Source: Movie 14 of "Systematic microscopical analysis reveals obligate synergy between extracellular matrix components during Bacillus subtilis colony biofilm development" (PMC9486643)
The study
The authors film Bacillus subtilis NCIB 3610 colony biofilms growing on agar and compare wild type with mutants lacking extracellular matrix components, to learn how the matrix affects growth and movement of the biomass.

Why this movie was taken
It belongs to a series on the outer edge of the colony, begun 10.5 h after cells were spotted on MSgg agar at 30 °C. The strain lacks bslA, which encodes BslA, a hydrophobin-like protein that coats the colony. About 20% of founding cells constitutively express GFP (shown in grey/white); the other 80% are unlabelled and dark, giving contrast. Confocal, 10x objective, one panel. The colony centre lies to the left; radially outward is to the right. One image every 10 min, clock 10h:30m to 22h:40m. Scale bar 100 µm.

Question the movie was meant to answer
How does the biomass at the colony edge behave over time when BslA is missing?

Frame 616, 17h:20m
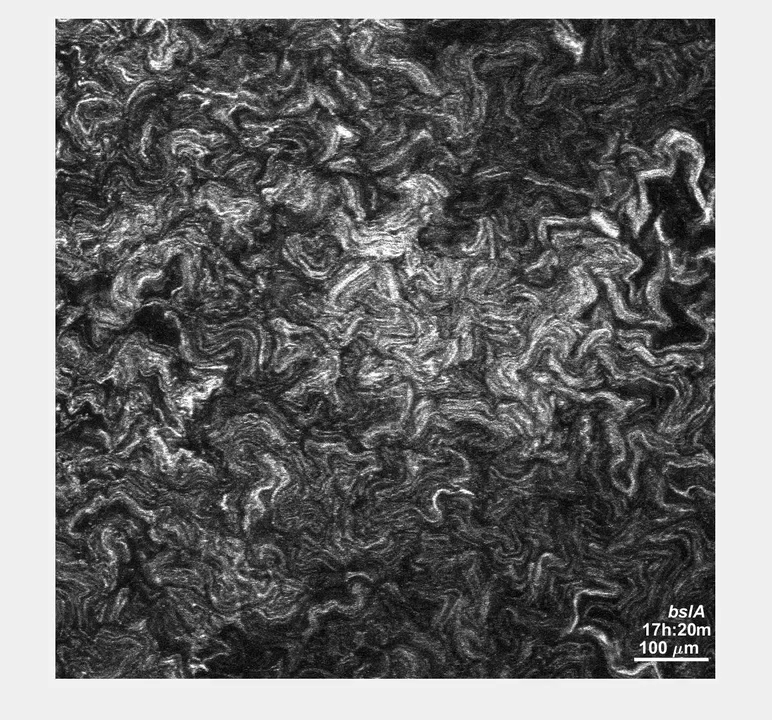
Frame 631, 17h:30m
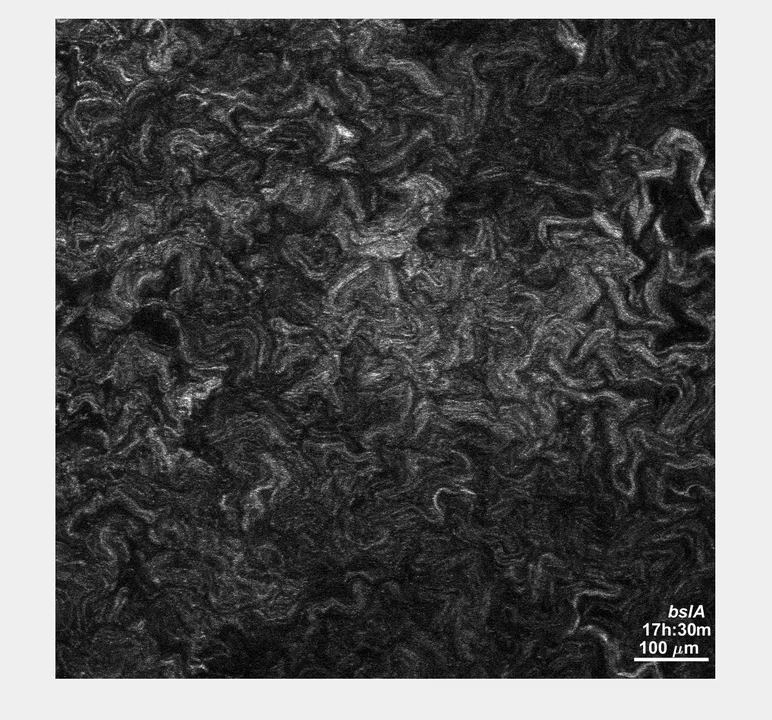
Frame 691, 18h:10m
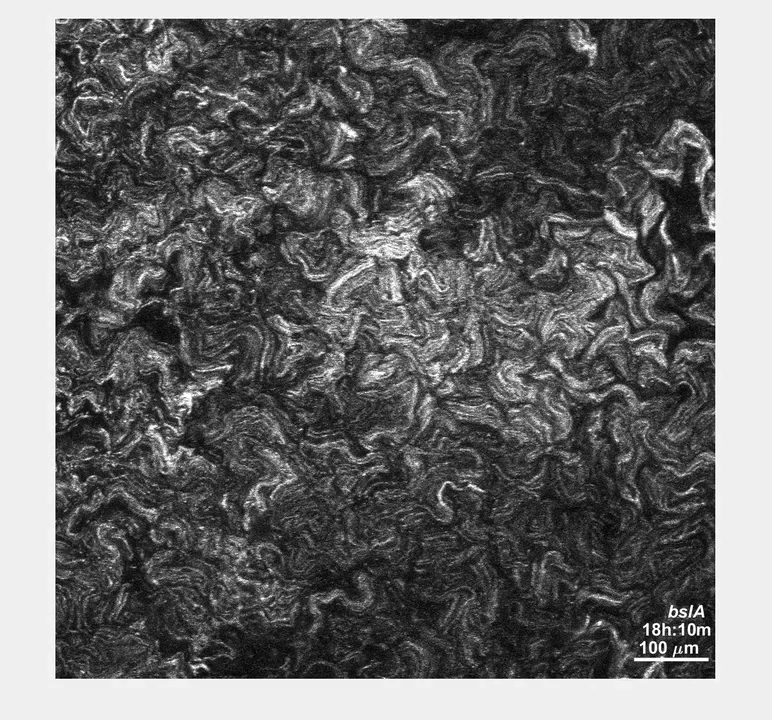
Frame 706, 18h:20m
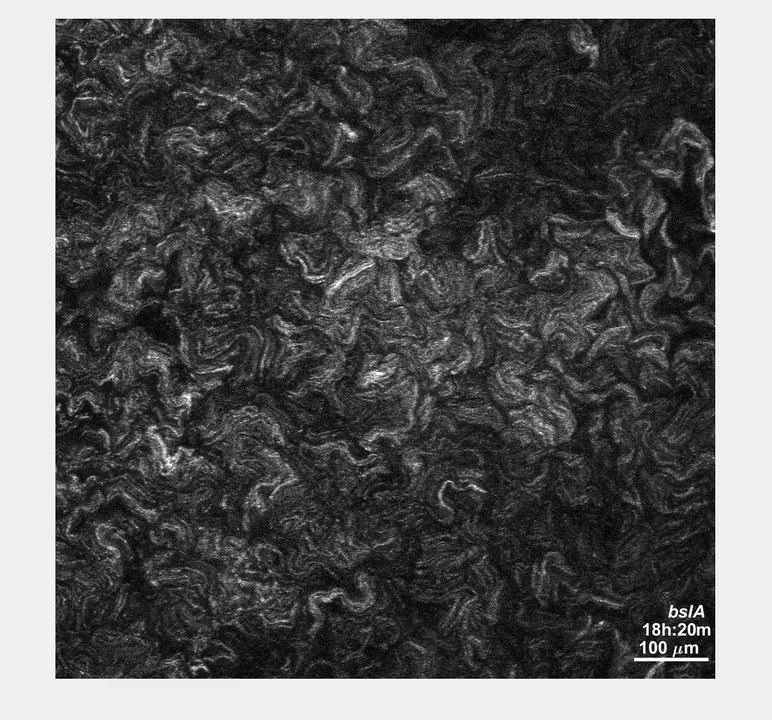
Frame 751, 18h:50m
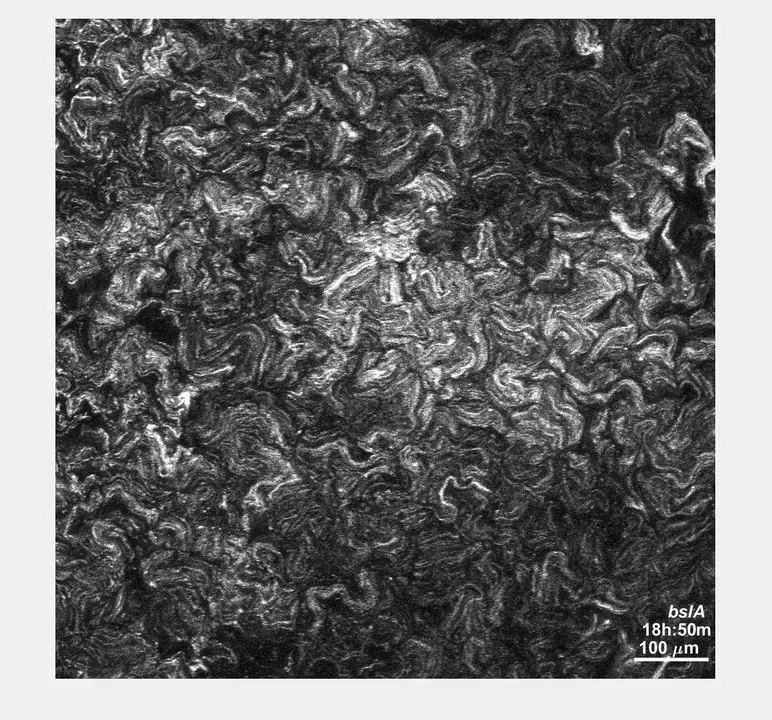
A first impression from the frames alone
A compact labelled fold grows in place inside a dark surround while neighbouring bundles are nearly still. Seen: at 17h:20m-17h:40m a small labelled lobe is set in a dark cup. By 18h:50m it is taller, and by 19h:10m-20h:20m it is a bold L-shaped curl roughly twice as large by eye, with an abrupt dark notch beside it. It then persists to the end. Bundles around it keep their positions to a few micrometres for much of this time, so in-plane transport does not easily supply the added labelled material. Inference: the bundle may be buckling vertically, with more of a rising or sinking fold entering the optical section. In-plane jamming would then be accompanied by a switch to out-of-plane folding. The notes treat this region mainly as static and do not single out this fold. Loss of BslA is generally associated with altered colony architecture, so a possible early vertical buckle in this strain is worth checking. Slow focus drift through an existing fold is the main alternative.

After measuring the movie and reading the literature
A growing fold pushes jammed bacterial neighbours aside
In one crowded Bacillus colony lacking the coat protein BslA, a small fold of glowing cell chains grew about four-fold in visible area while neighbours moved outward; ordinary growth of trapped chains is enough to explain it, but the fold's height could not be seen.

Two tests this explanation needs could not be run: the fold's height, because only projections are supplied, and the growth rate of its own cells. No second bslA field or wild-type edge field was available within the movie limit. Cause is therefore inferred.

What is seen: behind the former unlabelled sector of a jamming bslA margin, a labelled streak visible from about 16:20 curls into a lobe in a dark cup by 17:20 and a bold L-shaped fold by 19:10-20:20. After normalising for brightness jumps, labelled area rose from about 630 um2 at 17:20 to 1210 at 18:50, 2110 at 20:00 and 2400-2700 from 21:00. Doubling took about 83 minutes, later about five hours. A disc carried by optical flow grew less, 1.9-fold by 20:00, so some of the apparent gain may be brightening, merging or piling up.

The second half of the observation fails. While the fold grew, neighbours moved a median 19 um (17:20-20:00), more than the field's 11 um, and became nearly still only afterwards. Flow was outward at all six radii. At face value this accounts for somewhat over half of the area gain, and more after correcting for the method's roughly 70% recovery. The flux was not exceptional, at the 85th percentile of controls.

The proposed buckle entering the optical section does not fit the method: the legends describe maximum-intensity projections of z-stacks. Focus drift is disfavoured likewise. The paper's mean division time, 54 minutes in wild type with bslA comparable, is faster than the fold's doubling, so trapped growing chains shouldering neighbours aside is enough. Lift remains possible as an accompaniment, since the cup cuts across chain texture.

The fold is not singular. In this one field 9 of 182 non-overlapping discs at least doubled by 22:40 and 24 of 182 at least halved. On the same clock no disc doubled in one tapA and one tasA field, even with added noise. But those fields moved less; matched for motion, 1 of 172 and 5 of 164 doubled. So local expansion is not special to bslA. Contraction still differed (0 of 172 and 0 of 164), which could mean material leaving view, from one field per strain.

The paper describes restricted lateral movement, bundling, twisting and rising of chains, with bslA the exception among flatter mutants. Its landmark figures (5 and 6) stop after 1 h 40 min, before this fold, and no figure viewed plots local expansion. Local buckling, multilayer crumpling and lift-off of growing chains are known (PMC6533293). I judge this an ordinary case of a known process. The deposited z-stacks cited in the Methods would settle whether it lifts.

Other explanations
1) Rising fold or vertical buckle as the main cause: about 25%. For: the paper says crowded chains bundle, twist and rise, with bslA the exception among mutants that form fewer 3-D structures; texture cut by the dark cup; many contracting discs in bslA and none in tapA or tasA, even motion-matched (24/182 against 0/172 and 0/164). Against: the movie series is shown as maximum-intensity projections of z-stacks, so a fold cannot 'enter the optical section' unless it lay outside the stack; disc brightness relative to field changes only from about 1.0 to 1.1-1.4. Untested: height.
2) Focus drift through an existing fold: about 3%. Against: projection; outward-moving neighbours; sites that expand and sites that shrink coexist at the same frames.
3) Inflow of labelled bundles: about 2%. Against: net flux outward at 6 of 6 radii. Labelled material alone was not tracked separately.
4) Display scaling or compression as the main cause: about 5%. Gain jumps and the straight edges of the late notch near x=576, y=267 look codec-like, but the cup was rounded at 17:20-18:10 and the notch does not sit fully on a 16-px grid; flow used locally normalised images.

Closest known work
PMC6533293 (opened by passages): chaining B. subtilis on agar. Growth stress buckles chains locally, crumpled regions become multilayered, and domains lift near -1/2 defects. Same: localised folding of growing, crowded chains. Differs: laboratory strain 168 at 21 C; lift-off shown by SEM and simulation; no bslA mutant or local-area measurement in the passages read.
PMC9486643 (source, opened): reports bundling and rising in wild type, with bslA the exception among mutants; no fold-level measurement.
PMC4403855 (not opened, abstract opening only): bundle loops that push themselves outward at the colony edge; not trapped folds.
Left as new: only the measured growth of one fold and a count of expanding and contracting spots in one bslA field.

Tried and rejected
Claim that local doubling is absent in tapA and tasA: true on the same clock, even with added noise (0/182 each), but came out against me when windows were matched for motion (1/172, 5/164); narrowed. Matching started those windows earlier and made them longer, so it is not a perfect control.
Otsu outline: unstable between frames. Divergence maps: the fold is at the 46th percentile at 16:30-17:20, 82nd at 17:20-18:50 and 99th at 18:50-22:40, one of about a dozen similar peaks. Flux as proof that the fold is singular: 85th percentile only. Other source sites by eye: some, such as (450,350), show comparable curls, several do not. Splice check: a check ran out of memory; a check shows 74 timepoints of about 15 repeated frames and no splices.

